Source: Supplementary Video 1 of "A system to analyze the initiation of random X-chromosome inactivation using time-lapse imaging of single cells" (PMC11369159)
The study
The authors built a female mouse embryonic stem cell (ESC) line, Momiji (version 2), from PGK12.1 ESCs, to follow the activity of the two X chromosomes in living cells. Nuclear eGFP (green) is inserted at Pgk1 on the maternal 129 X, and nuclear mCherry (red) at Pgk1 on the paternal PGK X. A nucleus expressing both looks yellow to orange, one only green or red, neither dark.

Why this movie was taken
To track single cells and their descendants while ESCs are induced to become epiblast stem cells (EpiSC medium with bFGF, activin A and XAV939). Left: transmitted-light view; right: merged green and red fluorescence of the same field. Confocal imaging, 20x objective, 4 x 5 stitched tiles, 35 slices 1 µm apart, every 15 min; the paper describes about 4 days of time-lapse for this experiment. A small clock is at top left. No scale bar is evident.

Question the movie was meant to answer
How do reporter colour, cell number and cell survival behave over time in individual cells and their descendants during differentiation?

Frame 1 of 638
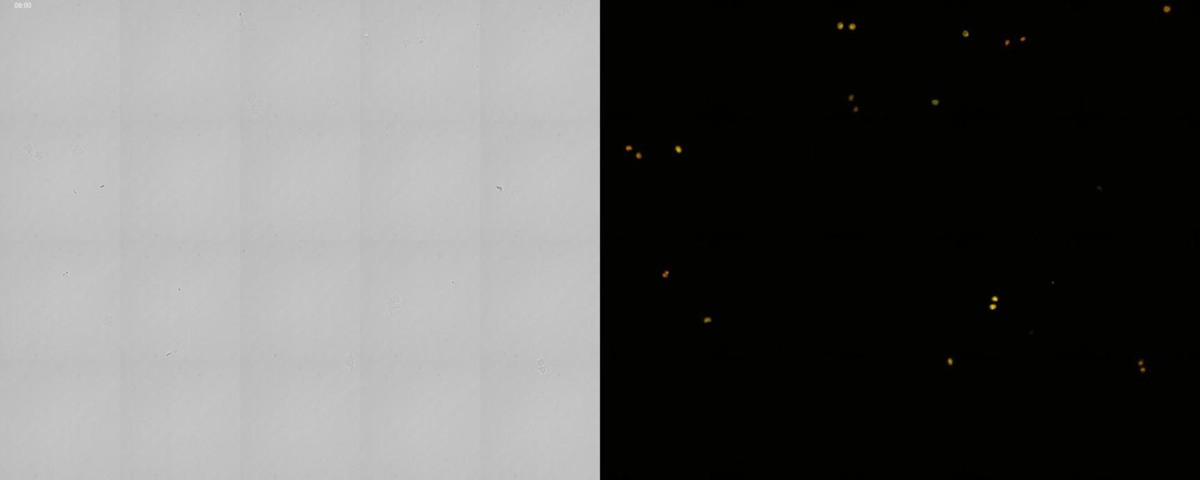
These are female mouse ESCs, in which both X chromosomes are normally active until the cells leave naive pluripotency. Each X reports on itself from Pgk1, a housekeeping glycolytic gene subject to X inactivation: nuclear eGFP reads the maternal 129 X, and mCherry the paternal PGK X. From other work, differentiation upregulates Xist on one X, and its RNA coats and silences that chromosome in cis; descendants then inherit the choice. bFGF and activin A, with XAV939 restraining Wnt signalling, push the cells toward the primed epiblast state. The experiment asks when each lineage loses one reporter, and which cells survive to divide. Fluorescent protein already made must decay or be diluted by division, so reporter loss will lag behind silencing. Loss of an entire X, common in female ESCs, could look the same.

At the start, roughly twenty labelled nuclei lie sparsely as singles and close pairs, ideal for tracing lineages. Nearly all the clear ones carry both reporters, so both X chromosomes are, or very recently were, active. Their eGFP-to-mCherry balance already differs between cells, but paired nuclei generally match, so they are probably recent sisters. A few nuclei are very faint, perhaps low-expressing, out of focus or unhealthy.

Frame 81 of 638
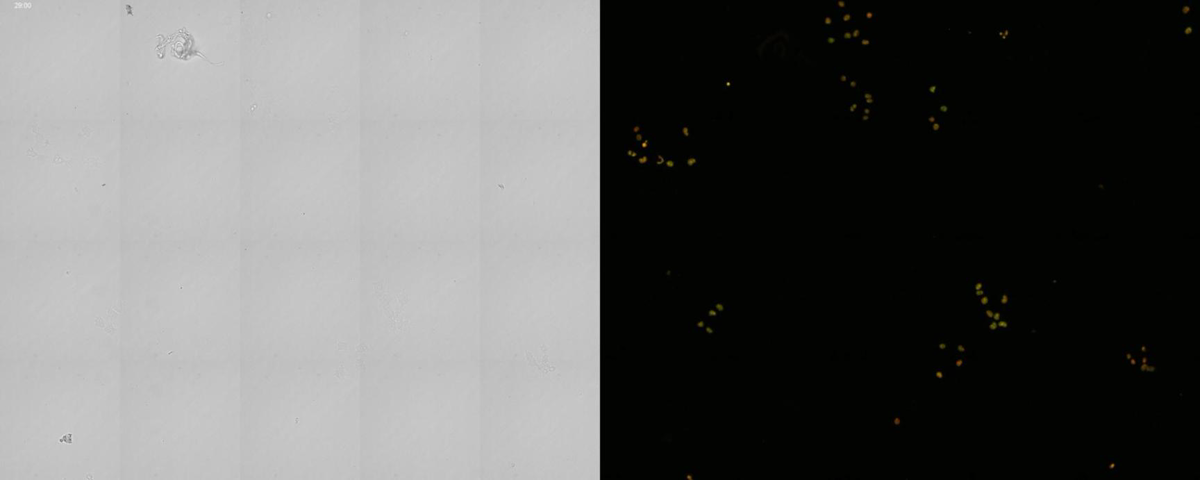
The surviving cells are cycling fast, and single founders have become small clones. Over about 20 h, two founder pairs grew to four nuclei and then to about eight, and three singles each reached four, so a cycle takes roughly 10-12 h. Labelled nuclei have more than doubled, to over fifty. Sisters move apart into loose groups, probably because the cells spread on the substrate and leave the compact naive state.

Growth is uneven. Two singles faded within the first few hours without leaving a clone, and one pair has ended as a tight group of bright specks, suggesting apoptotic fragmentation. A few isolated nuclei appeared late, probably resettled or migrating cells.

Nearly all living nuclei still carry eGFP and mCherry, so no clear silencing is visible. The brightest clone has dimmed, perhaps by dilution at division. In one four-cell clone, two nuclei lean toward eGFP and two toward mCherry; this could be early allelic bias or just expression noise.

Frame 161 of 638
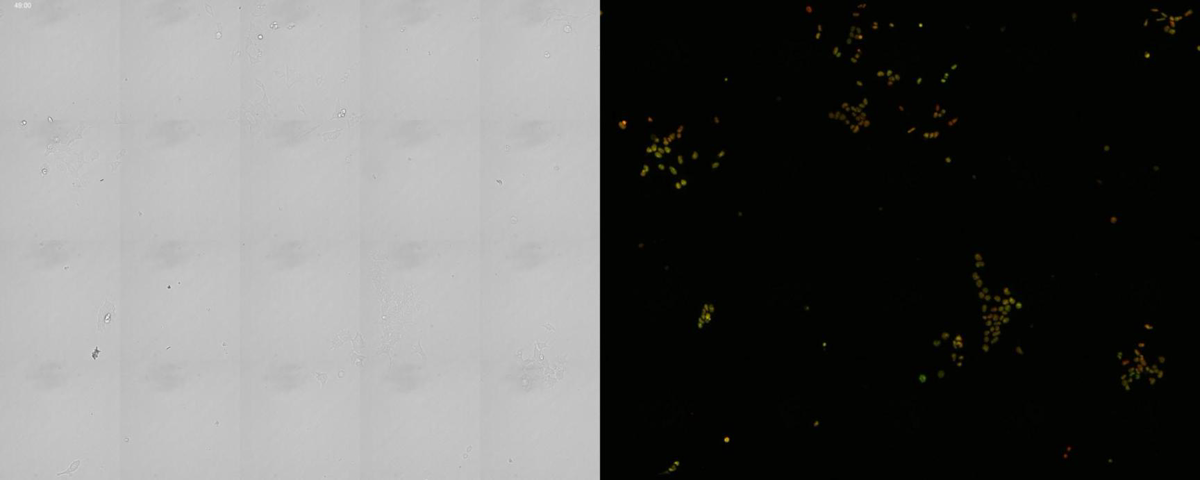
The clones keep expanding and their cells now crowd together, while the reporter balance begins to spread. Labelled nuclei rise from about 60 to 155 over 20 h. Roughly twenty of these appear across the field in the last half hour, too suddenly for division, so they probably resettled after a disturbance such as a medium change; the clones themselves a little more than double. The largest clone grows from about nine to over thirty, close to two more doublings and consistent with the earlier cycle estimate. The small clone of four only about doubles and draws into a tight knot; bright specks within it midway suggest that deaths offset divisions. Condensed bright bodies also recur in the left-hand clone, even as it grows. Several clones now pack closely, probably through renewed cell-cell adhesion, as in primed epiblast colonies.

The spread in eGFP-to-mCherry balance, flat for the first 25-30 h, widens by about a third. In the left-hand group, mCherry-leaning and eGFP-leaning nuclei become distinct about halfway through, although its founders already differed, and the right-hand clone becomes similarly mixed. Near the lower edge, an mCherry-dominant cell arrives from outside the field and has divided by the end. This could be the first sign of silencing on opposite X chromosomes, but X loss or allelic noise remains possible. Most nuclei still carry both proteins, so stable choice is not yet shown.

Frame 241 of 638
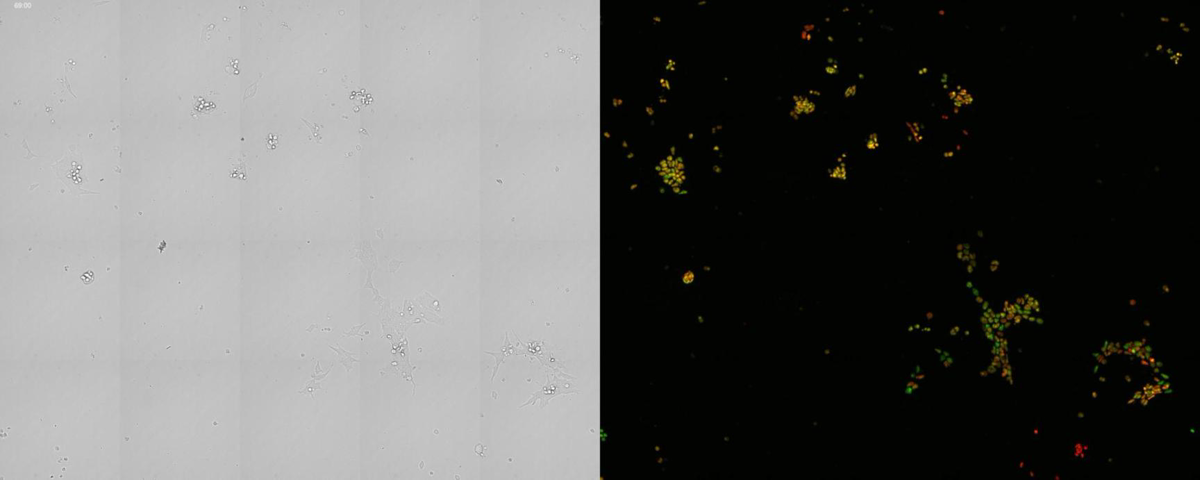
The clones are diverging: two keep spreading and growing, while many others contract into tight balls with little net growth, so deaths there probably offset divisions. Over about 20 h, the central clone nearly doubles to about sixty nuclei and the right-hand one rises from about 22 to nearly 40, whereas the upper groups together stay near fifty. The left group gathers into a dense colony. The upper clone draws together, apparently splits, and its parts round up. The small knot barely grows and ends as one ball. These balls match rounded, refractile cells in transmitted light, and late on they contain small, bright nuclear bodies, suggesting some apoptosis. Stacked or condensed nuclei would also look brighter, so the extra signal need not mean higher Pgk1 expression. The central and right-hand clones stay broad, with thin cell processes visible around them.

Single-reporter lineages are now clearer. Near the lower edge, the mCherry-dominant pair has become a cluster of about six or more, so its state appears heritable. eGFP-dominant nuclei accumulate within and beside the central clone. Opposite choices of silenced X fit this, but X loss could also produce it. Most nuclei still carry both reporters.

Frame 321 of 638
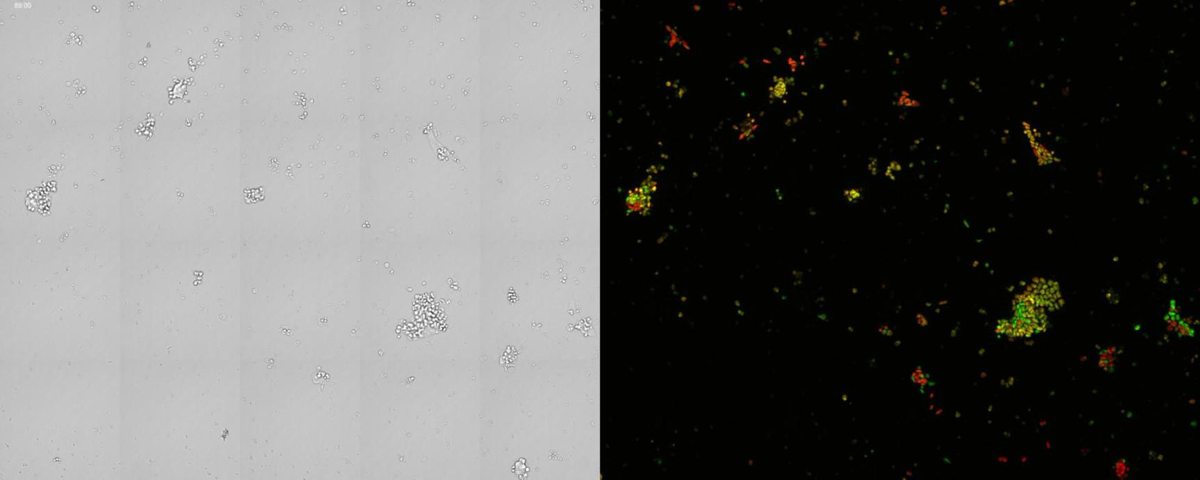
Cells are gathering into tight, motile colonies, and single-reporter cells increasingly occupy patches within them, consistent with inherited X choice. The central clone retracts its branches into one dense colony that now contains a patch of eGFP-dominant nuclei. The right-hand clone breaks into separate aggregates, one rich in mCherry-dominant nuclei, another with both single-reporter types. The mCherry-dominant cluster at the lower edge keeps its state. X loss remains possible, and many nuclei still carry both reporters.

The small left knot travels to the left colony and merges with it, so that colony's mCherry-rich patch need not share its lineage. A rounded, refractile ball is therefore not necessarily dying.

Between about 63.5 and 64.5 h (72:30-73:30 on the clock), the number of separate labelled nuclei more than doubles, from about 200 to 440, as scattered cells, most with both reporters, appear across the field. That is too many and too sudden for division. Cells were probably dislodged and resettled, perhaps during a medium change, making their ancestry uncertain. Many later disappear or fade, probably through poor attachment, death or joining colonies.

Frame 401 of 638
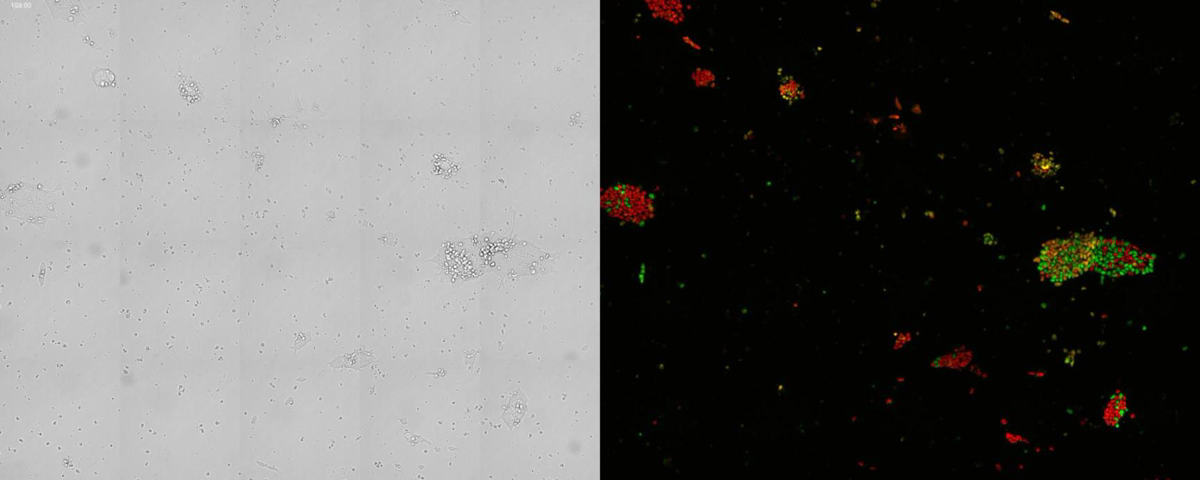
The survivors are now growing mainly as flat, cohesive colonies of mixed single-reporter cells, consistent with a primed, epithelial-like state in which X choice has become heritable. At about 87 h (96:00 on the clock), within half an hour, the colonies lose their refractile, rounded look and flatten, and most of the scattered cells are replaced by others in new places. In the same step the left colony loses about half its area, chiefly its double-positive rim, and the central colony about a fifth. This is too fast for stable fluorescent proteins to decay, so those cells probably detached or died, perhaps during a medium change. The left colony's mCherry-dominant core then expands strongly, with eGFP cells scattered through it.

The central and right-hand colonies bridge at about 96-97 h and join. The right half is almost fully resolved into single-reporter cells, while many cells in the left half keep both reporters, so timing differs between groups. The upper double-positive aggregate hardly grows and rounds up again.

mCherry predominates in several colonies; biased choice, few founders, selective survival or loss of the 129 X could explain this. The scattered cells thin out again. Mixing within colonies means that earlier patches do not reliably mark clones.

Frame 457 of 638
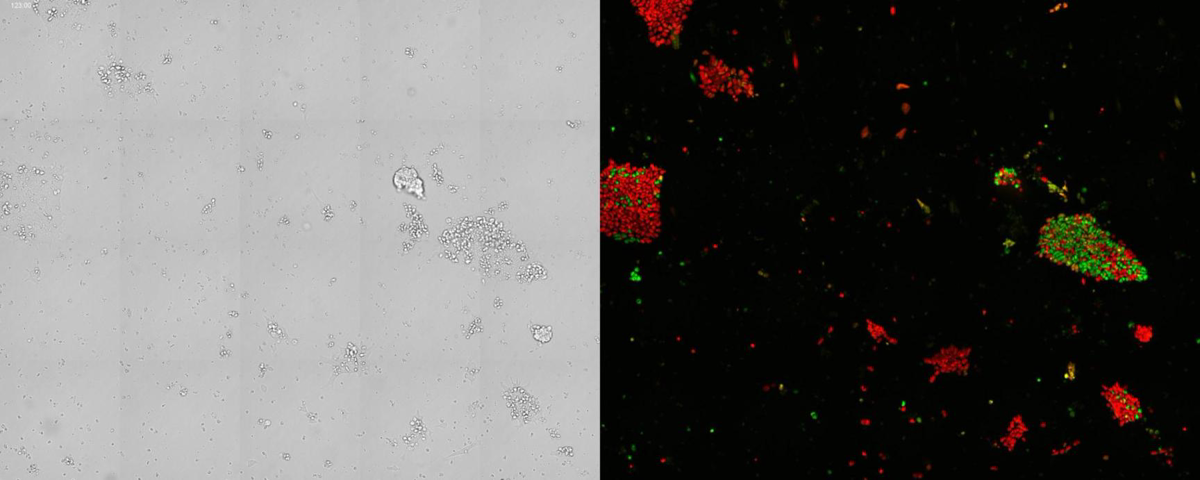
The delayed half of the fused central colony is now resolving into single-reporter cells, though not completely. Over about 14 h, the mixed share of its signal falls from about two thirds to under half, compared with about a quarter in the early half, as double-positive cells give way to interspersed eGFP-only and mCherry-only nuclei. Colony area grows by at most about two fifths, less than one doubling, so protein decay after silencing probably contributes alongside dilution, though loss of double-positive cells could too. Stacked nuclei may account for some of the mixed signal that remains.

Cells also keep exchanging between groups. An eGFP-only group of about four grows into a chain that touches the left colony, then withdraws into a ball. It probably leaves cells behind, because eGFP nuclei now line that edge of the colony. Above, a mixed aggregate sheds double-positive cells, approaches the mCherry cluster and merges with it. The left colony more than doubles in area with both cell types. In the lower-right colony mCherry cells multiply around roughly eight eGFP cells whose number hardly changes, so overgrowth rather than clear loss lowers the eGFP share.

The upper double-positive aggregate disperses and fades. At about 114 h, within the last half hour, two refractile balls, one mixed and one mCherry-only, appear with many scattered single cells. They probably floated in and settled, much as at 64 and 87 h, which points to a roughly daily medium change.

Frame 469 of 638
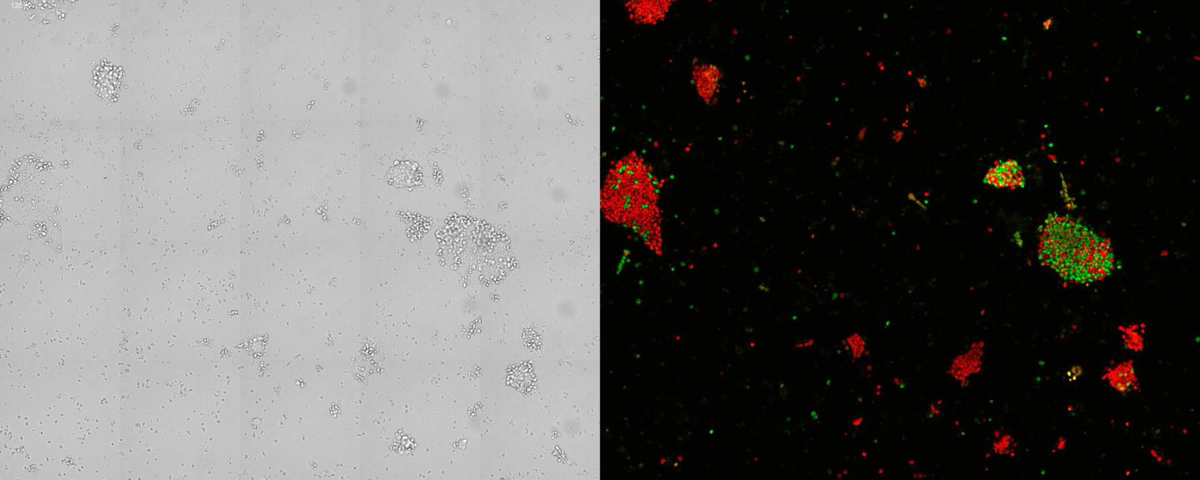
The newly arrived balls are attaching and spreading, which supports the earlier reading that they floated in and settled. Over about 3 h, the mixed ball loses its refractile outline, broadens and reveals more nuclei of both single-reporter types. The mCherry-only ball flattens and begins extending outward. Scattered cells also become more numerous, mostly early, and most of the clear ones carry eGFP or mCherry alone, so cells of unknown ancestry have probably resolved their X state too.

Established colonies mainly change shape. The central colony steadily withdraws its pointed end and rounds up, probably through cortical tension and cell-cell adhesion, although some cells could be lost at the tip. The left colony instead pushes out a pointed mCherry-dominant lobe, while the nearby eGFP-only ball stretches back into a chain. Several mCherry-dominant groups compact.

Reporter states within the colonies barely change, as expected when this interval is well under one cell cycle.

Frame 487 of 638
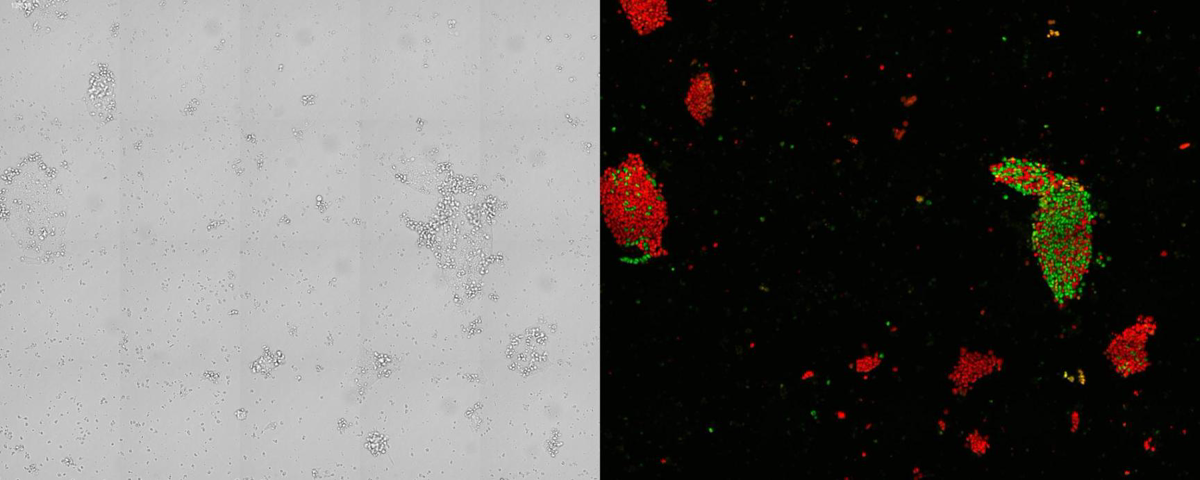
Separate colonies are fusing, probably as migrating edge cells make contact and cell-cell adhesion draws the groups together. Over about 4.5 h, the floated-in mixed ball sends a narrow, mCherry-rich tip toward the central colony and joins it, then the junction broadens into a continuous neck. A dim, elongated streak of double-positive cells reaches the contact site first, and another dim group joins the colony's flank. The central colony also lengthens, so its earlier rounding did not last.

At lower right, the floated-in mCherry-only group merges with the mCherry-dominant colony and the pair compacts. The left colony withdraws its lobe, while the eGFP-only chain swings round and touches its lower edge again.

Reporter states seem largely unchanged by contact, as expected if X choice is cell-intrinsic, but fusion further blurs ancestry. A few bright double-positive cells persist without clear growth. Scattered cells dwindle, probably through detachment, death or joining colonies.

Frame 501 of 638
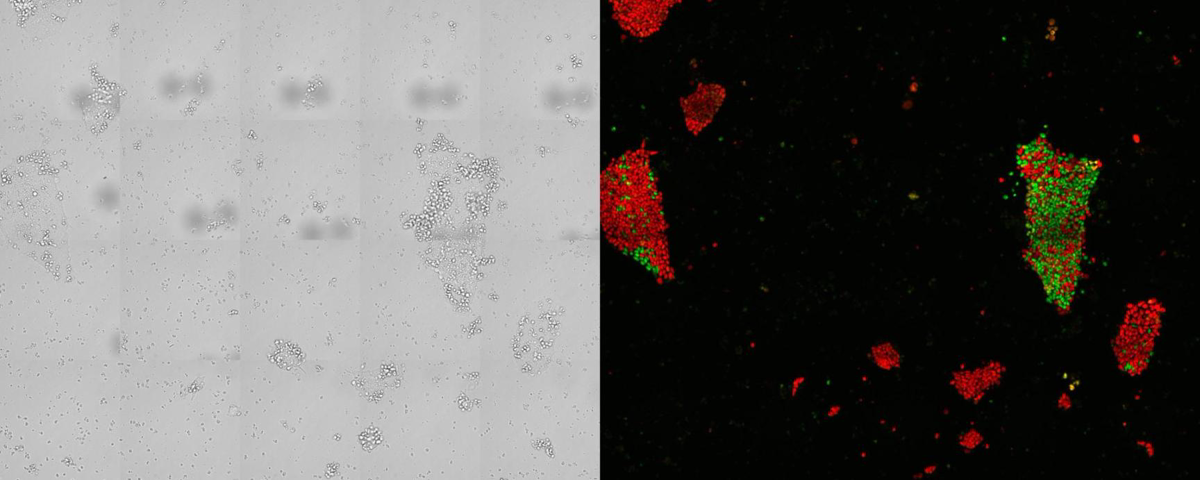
The central colony is now absorbing the floated-in mixed group as one cohesive sheet, probably because cell-cell adhesion and cortical tension shorten the boundary between them. Over about 3.5 h, the projecting arm shortens and its neck widens, until the two form a single wedge. Incoming mCherry-rich cells still cluster at the upper end, so fusion has not yet produced thorough mixing. A few double-positive nuclei persist near the junction.

The eGFP-only chain joins the left colony within roughly the first hour, and its cells remain along the lower edge as that edge becomes pointed. They keep eGFP among mostly mCherry neighbours, which supports cell-intrinsic inheritance, though this interval is too short to test it strongly. The lower-right colony elongates and still holds a minority of eGFP cells, while a small mCherry group rounds up.

The dim band across the central colony lies near a tile seam, so it is not evidence of silencing. The scattered double-positive cells still show no clear growth, and the uppermost group fades.

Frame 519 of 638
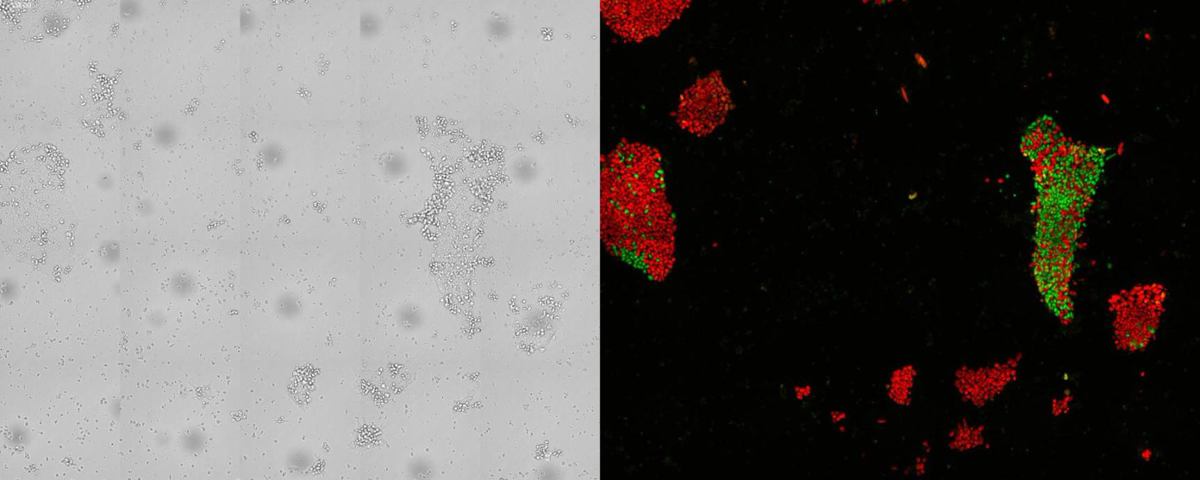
The fused central colony is being remodelled into a longer, narrower sheet, probably as cells rearrange while adhesion and cortical tension hold the group together. Over about 4.5 h its lower half slims and its tip advances slightly, while the incoming mCherry-rich cells remain a distinct knob at the top, so mixing is still incomplete. At the opposite upper corner, an mCherry cell pulls away late in the interval, with fine eGFP strands spanning the gap. These are probably stretched cells or processes containing leaked reporter, although eGFP is mainly nuclear.

The lower-right colony first tapers, then withdraws its point and rounds up, keeping its minority of eGFP cells. The left colony expands by about a fifth in area and blunts its pointed edge while its eGFP cells stay along the lower margin, and the mCherry-dominant group above it spreads and rounds. Division as well as flattening probably drives this spread. Reporter states barely change, consistent with stable X choice over part of a cycle. Meanwhile, the few double-positive cells near the lower colonies dwindle to about one, favouring loss or detachment over growth.

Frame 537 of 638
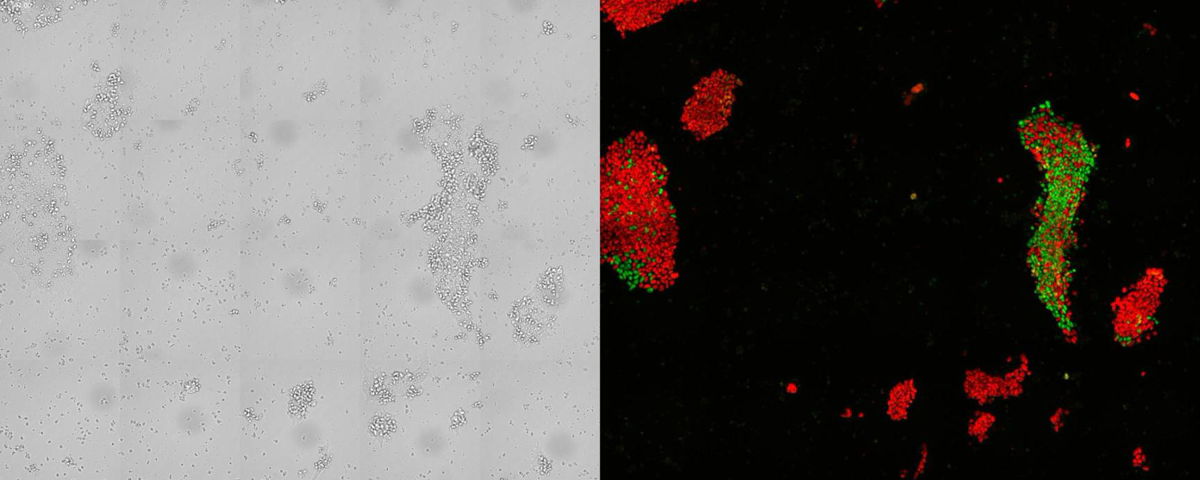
The central colony keeps converging into a long, curved band, and the incoming group is losing its identity as a separate knob. Over about 4.5 h the band slims and its lower end advances, led by a few mCherry cells, while an eGFP-rich edge pushes out at the top. Its area hardly changes, as expected of rearrangement rather than growth. The opposite upper corner stays tethered to the detached mCherry cell until the last hour or so, then withdraws abruptly as the strands vanish. That fits a stretched contact releasing under cortical tension, although tension is not measured here.

The lower-right colony stretches from its upper end, leaving its minority of eGFP cells at the opposite margin. The left colony instead gains about a fifth in area, a pace that division and flattening together could supply, and its eGFP cells along the lower edge spread into a looser band. Two elongated, mCherry-leaning double-positive cells between the colonies draw together, whereas the one near the lower groups stays put without dividing. Reporter identities otherwise show little change.

